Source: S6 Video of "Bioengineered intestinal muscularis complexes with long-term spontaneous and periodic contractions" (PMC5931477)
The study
The authors isolate intestinal muscularis cells (a mixed population from the smooth muscle layers of the gut) from 3 to 7-day-old mice, grow them in different culture media, and compare cell behaviour by video microscopy.

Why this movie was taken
It shows the traditional serum medium (DMEM with 10% fetal bovine serum), for comparison with a serum-free medium filmed separately using cells from the same animals. The cells come from mice expressing GFP from an actin-promoter transgene, so green marks the cells generally, not one cell type, and is not a calcium signal. Single panel, widefield fluorescence at 40x magnification; field about 3.7 mm2; no scale bar seen in the frames supplied. One culture sample is shown in successive clips at days 7, 14, 21, 28, 35, 42, 49 and 56, each about 30 s, played in real time; the first is labelled "Day 7". Between clips about a week passes, and whether the same field was filmed is not stated. No stimulus is mentioned. Filmed at room temperature (22 to 25°C).

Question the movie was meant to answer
What movement, if any, do the cells show within each clip, and does this differ with culture age?

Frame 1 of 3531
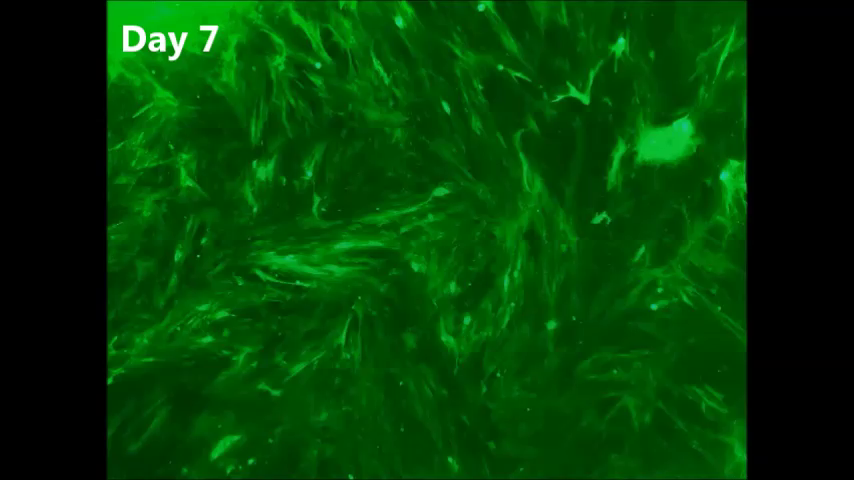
The culture at day 7 has spread into a nearly continuous sheet, so its cells are well placed to pull on one another if they can still contract. Cells from the muscularis normally include smooth muscle, interstitial cells of Cajal (ICC), enteric neurons and glia, fibroblasts and macrophages. In intact gut, ICC generate slow waves that pass electrically to smooth muscle; calcium then enters through L-type channels and activates myosin, shortening the cells, while enteric neurons adjust the rhythm.

Here, elongated, spindle-shaped cells lie side by side in bundles that sweep in different directions, as smooth muscle or fibroblasts do when crowding aligns them. A few branched cells stand out, as do small rounded cells and a compact bright mass, probably a multicellular clump. GFP marks all these types, so shape alone cannot identify them, and brightness reflects expression and cell thickness rather than activity.

The experiment asks whether this tissue-like network moves spontaneously, and whether that changes over eight weeks in serum. In other smooth muscle cultures, serum favours proliferation and a shift from the contractile to the synthetic state, which could weaken contraction. One frame cannot show whether these cells are moving; rhythmic, local shortening would be the sign to look for.

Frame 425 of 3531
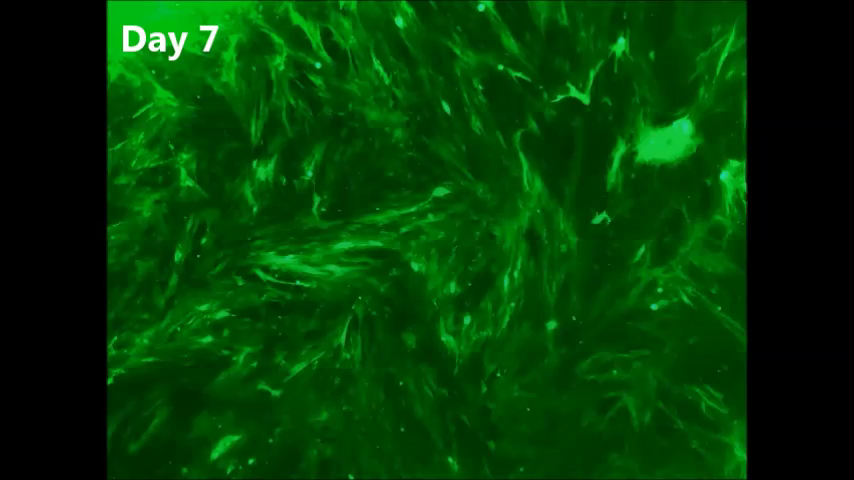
The day 7 sheet stays mechanically quiet through almost the whole clip, roughly 28 s. The aligned bundles, the branched cell and the bright clump keep their shapes and spacing to within about 2 µm at moments less than half a second apart, and no cells are drawn toward a contracting spot and released. The small differences in contrast look like image flicker, so they are not evidence of activity.

This argues against beating as well as large or sustained shortening in this field, leaving only very small movements or beats rarer than about two a minute. In mouse intestine, slow waves come every few seconds when warm and slow down on cooling. Yet cells from the same animals in the serum-free muscularis medium, also filmed at room temperature, beat at day 7 about every 8 s for about 3 s at a time, so coolness alone is a poor explanation. They moved in only a few spots, so this field may simply lack a contractile patch. Otherwise, smooth muscle may have lost its contractile state in serum, or ICC may be too few or poorly coupled to pace it. Crawling would be too slow to show in half a minute.

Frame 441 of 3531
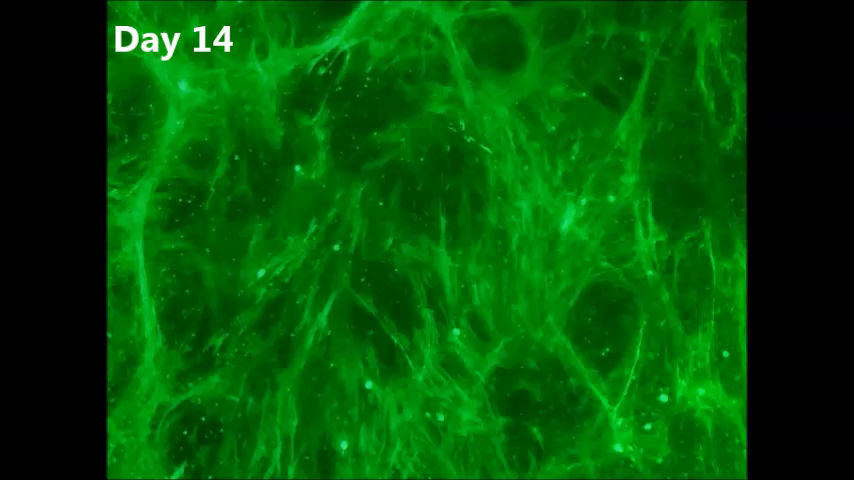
By day 14 the culture appears to have reorganised from a fairly flat sheet into a thicker network: cells have gathered into long cords that merge at junctions and border rounded, dim areas. A week separates the clips and the field may differ, so the individual cells cannot be followed, and the missing day 7 clump need not have dispersed.

Proliferation in serum probably supplied more cells, while sustained actomyosin pulling on neighbours and matrix could have drawn them into cords; the straight strands converging on a bright node fit such tension. In other smooth muscle cultures, crowded cells likewise form multilayered ridges with thinner valleys between them. Fibroblasts can build similar cords, so this pattern does not show that smooth muscle remains contractile. The dim areas may hold thin or weakly expressing cells rather than bare dish.

This slow remodelling is separate from beating, which day 14 frames seconds apart must test.

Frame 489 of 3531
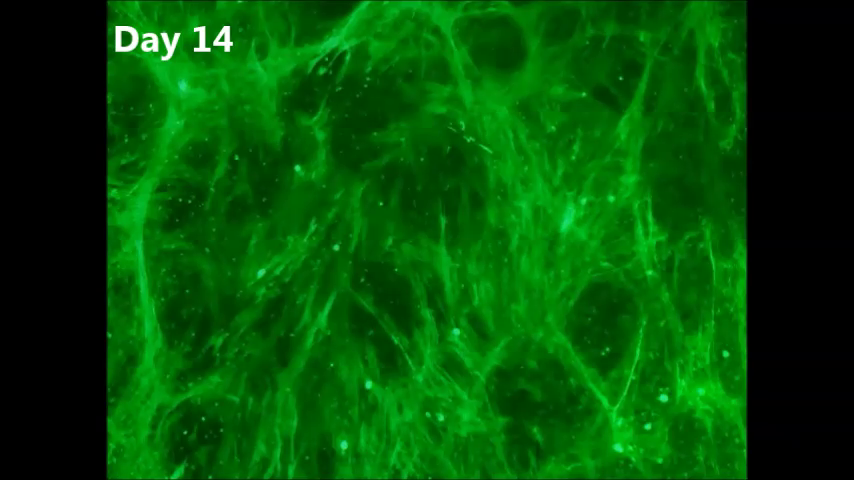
The day 14 network holds still for these roughly 3 s. The two straight strands keep their angle and still meet at the same bright node, the rounded dim area between them keeps its outline, and the long cords and small round cells stay in place. Because the moments sampled here are about half a second apart, a visible smooth muscle shortening that takes a second or more to develop and relax should have shown; none did, and the slight changes in sharpness are no more than flicker.

The cords are therefore probably under steady tension, with actomyosin pull balanced by adhesion to matrix and neighbours, rather than rising and falling with calcium. That would suit fibroblasts or synthetic-state smooth muscle, but so would contractile cells resting between beats. At room temperature slow-wave intervals could well exceed 3 s, so this rules out only fast beating, and the rest of the clip must test slower rhythms.

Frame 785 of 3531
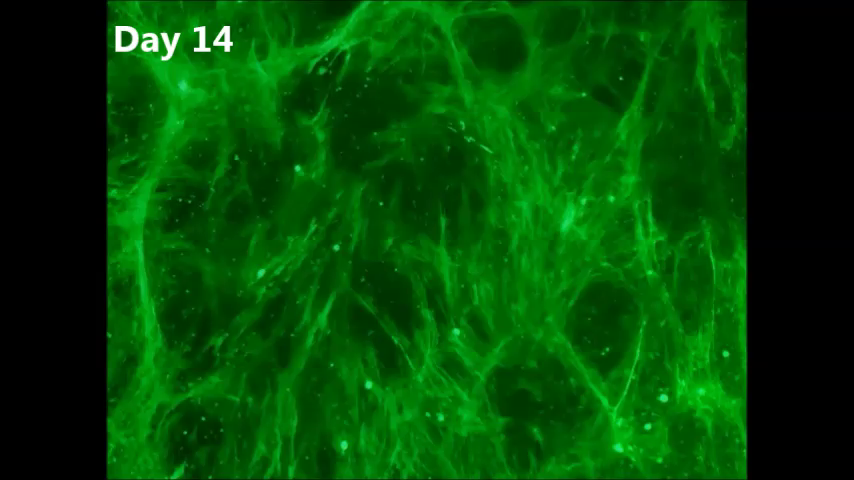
The day 14 network stays mechanically still for roughly another 20 s, so the slower rhythm left open earlier does not appear. The long cords keep their course, the two straight strands still meet at the same node, and the cells around the dense central bundle hold their spacing to within about 2 µm at moments less than half a second apart. The slight dimming is spread across the field without displacement and falls partly in steps, so it is probably video processing with perhaps some bleaching, rather than cells thinning or shortening.

A contraction lasting a second or more, or a gradual drift in tone, should have bent or shifted these strands. In the serum-free muscularis medium, cells from the same animals filmed at room temperature at day 14 pull large parts of their network every 7 to 8 s, so two or three such beats would have fitted here. The tissue therefore probably carries a steady load, and the cool conditions are unlikely to be the whole reason. Whether its smooth muscle has lost contractile proteins or lacks a pacemaker input from ICC remains unresolved. So far, the extra week has changed the architecture without revealing beating.

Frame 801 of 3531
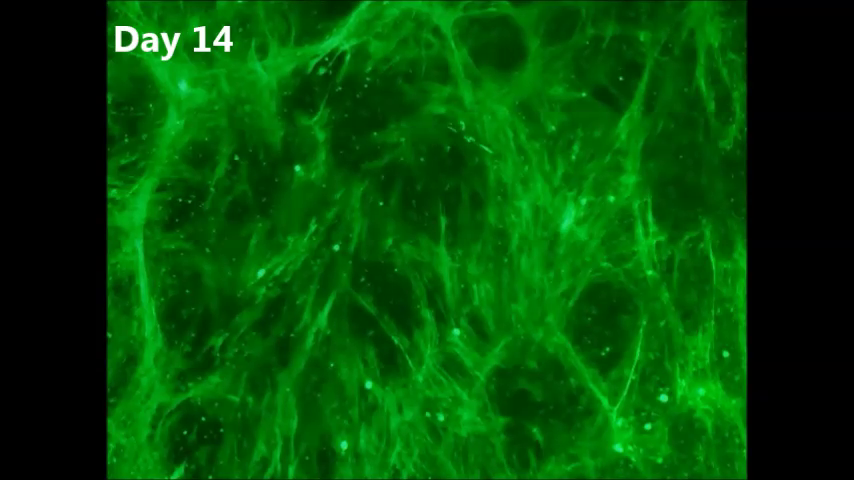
The day 14 network shows no contraction over this further second or so. The long cord at the edge of the culture keeps its course, the spindle-shaped cells beside it hold their length and spacing, and the small round cells stay in place relative to both. A smooth muscle cell shortening against these cords should have pulled its neighbours toward it, and none are displaced. Slightly crisper contrast returns abruptly across the field, which points to video processing rather than to the cells.

Near the end of its clip, this tissue therefore still looks like one under steady tension, probably with actomyosin pull balanced by adhesion, and not one driven by rhythmic calcium entry. One second adds little against rare beats, and it does not separate lost contractility from absent ICC pacing. Day 21 is the next useful test.

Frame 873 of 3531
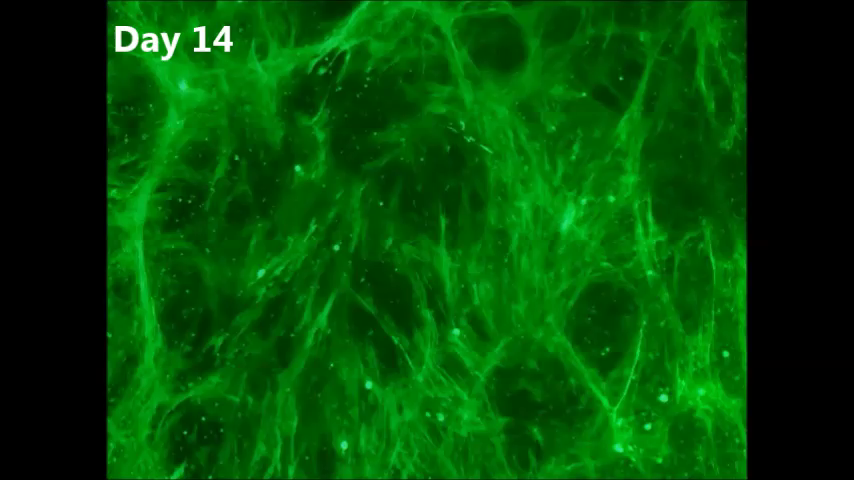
The day 14 network stays mechanically quiet for this last stretch of nearly 5 s. The long edge cord, the spindle-shaped cells fanning out beside it and the arc of cells bordering the rounded dim area all keep their positions. The small round cells lying among them, which should be carried along if the sheet beneath were pulled, are not displaced either. With moments less than a second apart, a visible shortening lasting a second or more should have shown.

Nearly the whole clip has now passed without detectable contraction, which makes a regular, vigorous rhythm at day 14 unlikely in this field, although rare or very small twitches remain possible. Stillness does not mean electrical silence: GFP here does not report calcium, so ICC or smooth muscle could still generate slow waves or calcium transients too weak to engage enough myosin, or cells could shorten against cords too stiff to yield visibly.

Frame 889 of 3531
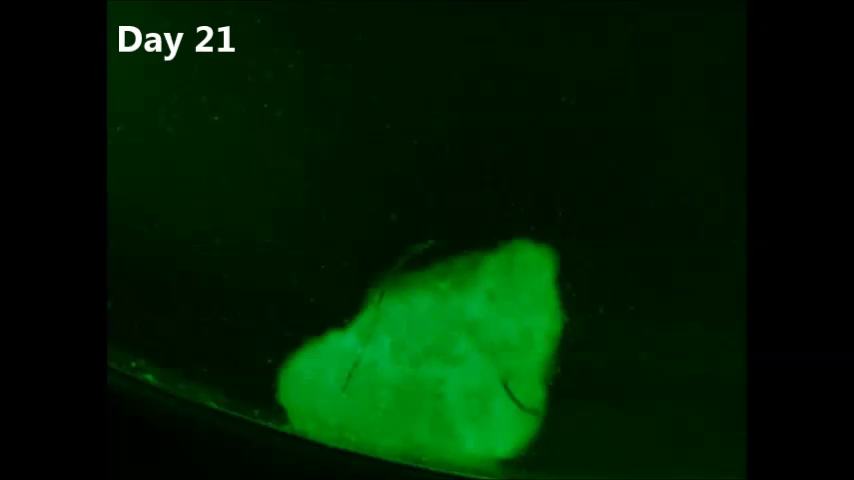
By day 21 the cells have apparently pulled off the dish and gathered into one thick, compact mass against what is probably the well wall, leaving only scattered faint specks and a thin fluorescent strip along that edge. The week between clips hides the event, and the field may differ, but this is the outcome expected if the steady tension I inferred at day 14 finally exceeded adhesion. Actomyosin pull summed through cell junctions and matrix would tear the sheet at a weak point, and the freed tissue would then shrink until its own bulk resisted. In other dense cultures, fibroblasts as well as smooth muscle retract this way, so the collapse shows force generation but not phasic contractility. Peeling during a medium change could have started it.

The mass's even, intense GFP signal probably reflects stacked cells rather than higher expression. Its outline holds steady over these first moments, too brief to test for beating. Less anchored to the dish, it should now deform more readily if its muscle contracts.

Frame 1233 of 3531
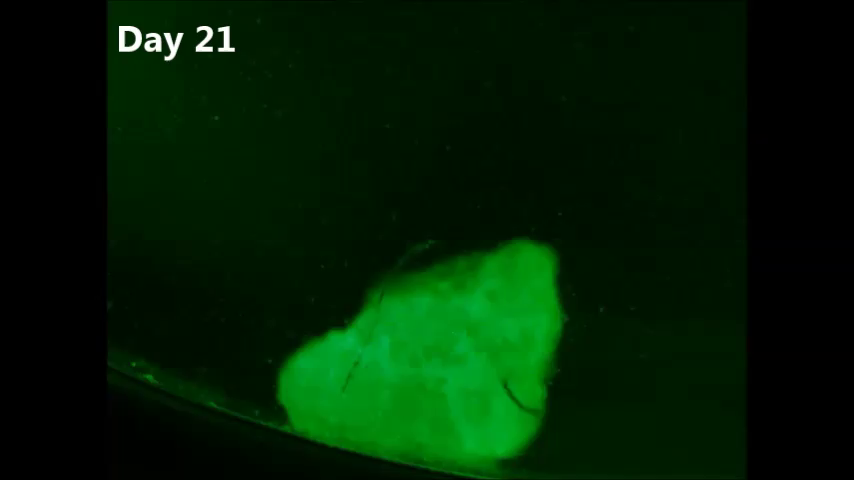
The day 21 mass stays still for roughly 23 s: its lobes keep their outline, its two dark linear features, possibly creases or fibres, neither bend nor shift, and its contact with the presumed well wall is unchanged. Coordinated shortening of many coupled smooth muscle cells should have dented the free edge or distorted those lines. At moments less than half a second apart neither moved by more than about 2 µm and the projected area held at about 0.54 mm², so neither a visible beat nor an ongoing collapse is likely.

I suggested that weaker anchorage would make contraction easier to see; the mass's thickness could equally stiffen it and hide small local shortenings. The tissue has probably settled where actomyosin tension is balanced by compressed cells and matrix. In other cultures, tissue roughly a millimetre across often has a poorly oxygenated core, which could further suppress contraction. Retained GFP argues against wholesale lysis but does not prove that the cells are healthy or excitable.

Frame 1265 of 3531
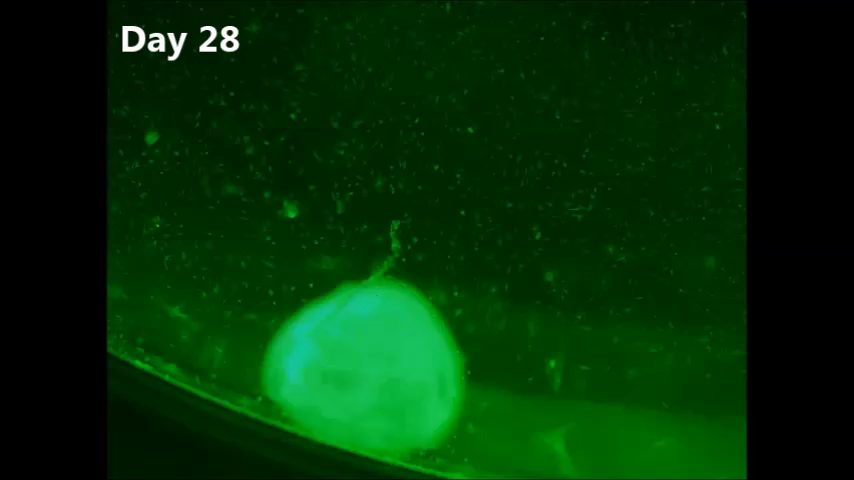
By day 28 the mass has apparently compacted further, from a lobed, irregular clump to a smooth dome with about a third less projected area (roughly 0.54 to 0.36 mm²). Its similar place against the presumed well wall, and a thin strand trailing from its free side as a fainter one did at day 21, suggest it is the same tissue. My day 21 balance between tension and compression was therefore probably temporary. Actomyosin in the outer cells, together with cell-cell adhesion, would smooth the surface as cells slowly rearranged, as smooth muscle clusters do in culture (PMC10008632). Cell loss, or a change in orientation or thickness, could also reduce the area.

The strand is probably a remnant of retracted sheet or matrix. The many specks around it could be remnant cells or debris; the background is also brighter, so greater exposure may explain both them and the mass's stronger GFP.

The day 21 tissue stayed still to the end of its clip, and the day 28 moments, a fraction of a second apart, cannot yet test for beating. Slow compaction needs no pacemaker.

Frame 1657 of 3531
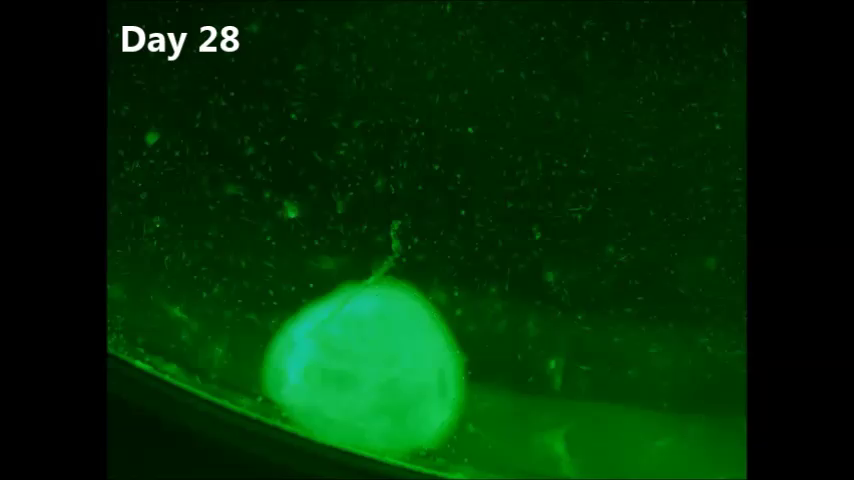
The day 28 tissue mass shows no contraction over roughly 26 s. Its smooth margin, its contact with the presumed well wall and the dimmer patches on its face all stay put. The thin strand is the most telling, because it should tilt or be tugged if coupled smooth muscle shortened beneath it, yet it keeps its kinks and angle. Moments less than half a second apart show no shift above about 2 µm, although the mass's near-saturated signal could hide small internal movements.

Compaction could still be under way: losing about a third of its area in a week would mean only some 0.002% during this clip. The stillness therefore fits cells holding slow, tonic actomyosin tension without phasic activation, but not that alone; unexcitable or dying cells would look the same.

The strand appears to continue as a line across the mass's face, so it is probably a fibre or matrix cord lying along the tissue rather than simply a tail from its edge. The surrounding specks do not visibly drift, so most are probably stuck to the dish.

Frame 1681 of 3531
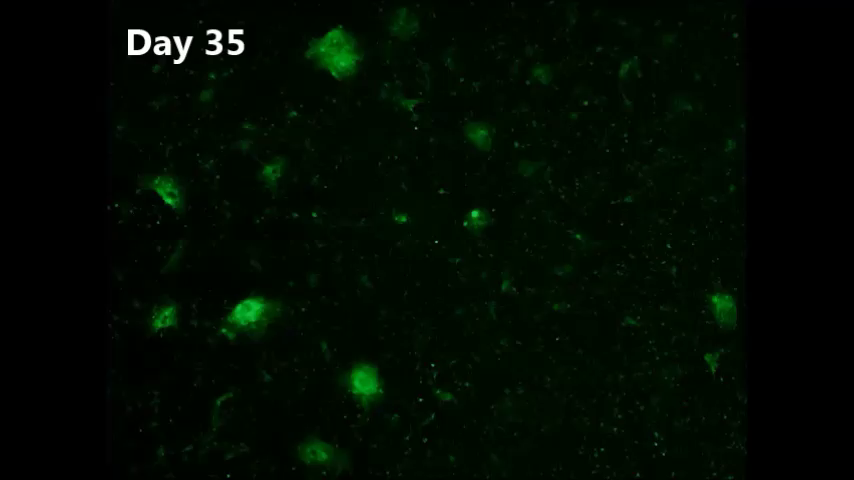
By day 35 this part of the culture holds no tissue mass, only separate bright cells or clusters with many dim, small cells and specks between them and no sheet joining them. The presumed well wall is also absent, so this is probably a different field; the day 28 mass may persist elsewhere or have washed away at a medium change. Going by the stated field area, the larger patches are roughly 100 to 180 µm across, so they could be very spread cells or a few cells together. Their ragged margins and short projections suggest some still adhere.

These are probably cells that stayed behind when the sheet retracted. The image is dim, so cover is easily underestimated, but serum and open space should favour regrowth, and the lack of a new sheet suggests poor proliferation, perhaps senescence, or continuing death and detachment. Widely separated cells also have little visible contact through which to share pacemaker current or force, so any beat here would have to arise within a cell or cluster. The day 28 mass stayed still to the last moment sampled; one day 35 frame cannot test movement.

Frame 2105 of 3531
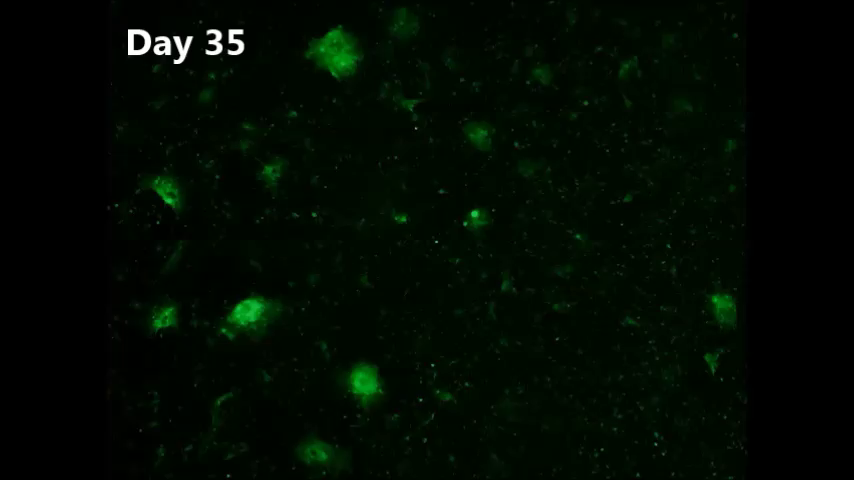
The remaining day 35 cells and small clusters stay mechanically quiet over roughly 28 s. The larger patches keep their ragged margins and short projections, the rounded one with a dimmer centre neither shrinks nor relaxes, and the spacing between patches is constant. Slight fading of faint cells is no larger than image flicker.

This sparse culture removes one earlier explanation, since no stiff cords or thick mass restrain these cells. A patch about 150 µm across shortening by 5% would move its edge some 7 µm, whereas at moments less than half a second apart nothing attached shifts by more than about 2 µm, so even a short beat of that size should have shown. Firm adhesion to a rigid dish could still hold cells nearly isometric. Crawling at about 1 µm per minute would be undetectable.

Stillness therefore fits non-contractile, synthetic-state or fibroblast-like survivors, but equally unpaced or failing cells. Coolness is a weaker explanation, because cells from the same animals in the serum-free muscularis medium beat at this age at room temperature.

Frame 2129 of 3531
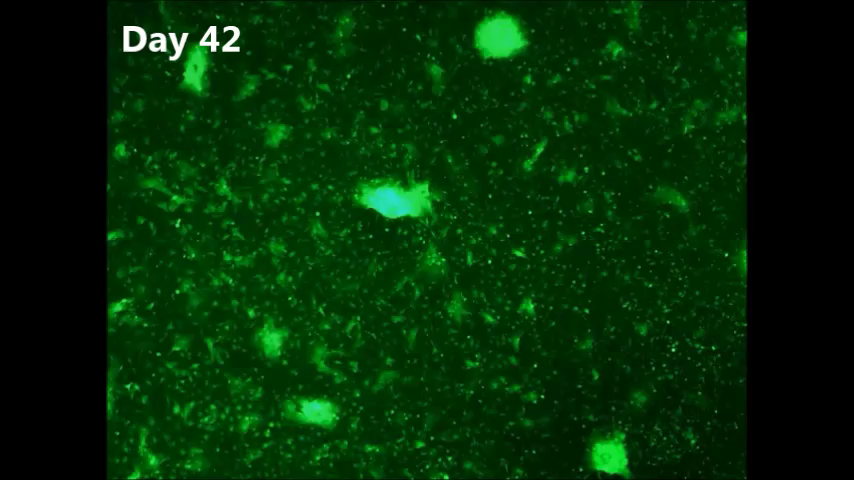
By day 42 the survivors appear as a few compact clusters among many small, dim cells and specks. The background is also brighter, so greater exposure or gain could reveal material that was too faint before; regrowth over the week is possible but not shown.

The roundest cluster is about 170 µm across, large for one cell, so it is probably several cells drawn together by cell-cell adhesion and cortical actomyosin, a small version of the day 28 dome. Others keep ragged edges and probably still grip the dish. The short, elongated pieces could be single spindle-shaped cells, while the finest specks are as likely debris from dying cells. No continuous sheet links them, so force could hardly spread across the field.

The day 35 cells stayed still to the last moment sampled; one day 42 frame cannot test movement.

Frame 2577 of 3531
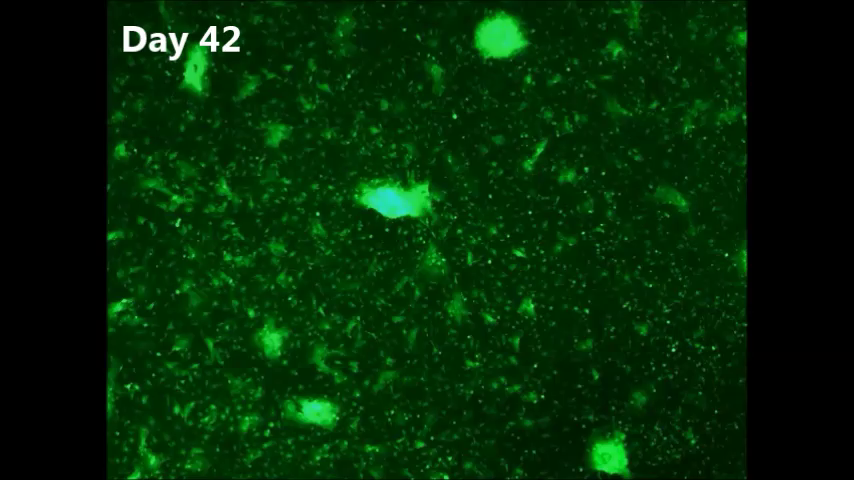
The day 42 survivors stay mechanically quiet over roughly 30 s. The rounded cluster keeps its outline, the ragged ones neither draw in nor relax, and the small spindle-shaped cells among them hold their length. Nearly all the fine specks also stay in place beside the clusters, so nothing is tugging the surface around them, and most specks are probably attached rather than floating. The slight background dimming moves nothing and is within image flicker.

No contraction has been visible in sheet, cords, mass or scattered clusters, so mechanical restraint alone is a less likely explanation. Cool conditions are also unlikely to suffice, because cells from the same animals in the serum-free muscularis medium, filmed at the same room temperature, beat at every age up to and including day 42. A cause tied to the serum culture fits better: smooth muscle shifted out of its contractile state, too little ICC pacing, or overgrowth by fibroblasts. Failing health could add to this at late ages, although the retained GFP argues against wholesale lysis.

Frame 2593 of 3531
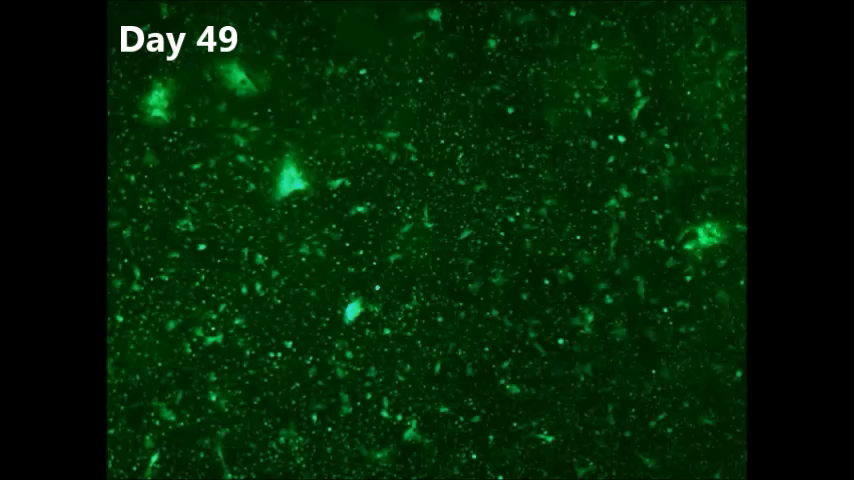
By day 49 the culture has apparently lost large clusters: they are fewer and smaller than at day 42, with no large rounded aggregate in view. The largest survivors, roughly 100 to 140 µm across, include a triangular one whose drawn-out corners suggest it still pulls against a few adhesion sites. The small cells and specks between them are no fewer, but a smaller share are spindle-shaped, as happens when cells lose adhesion and actin tension before detaching or dying.

Continuing loss or break-up of clusters, through senescence or death, would explain this, and the fine specks could be the debris. A different field would explain it too, and the signal's changed appearance suggests altered imaging, so lower brightness need not mean less GFP. Cells that keep GFP probably still have mostly intact membranes.

The day 42 clusters stayed still to the last moment sampled. The first day 49 moments are too brief to test for beating.

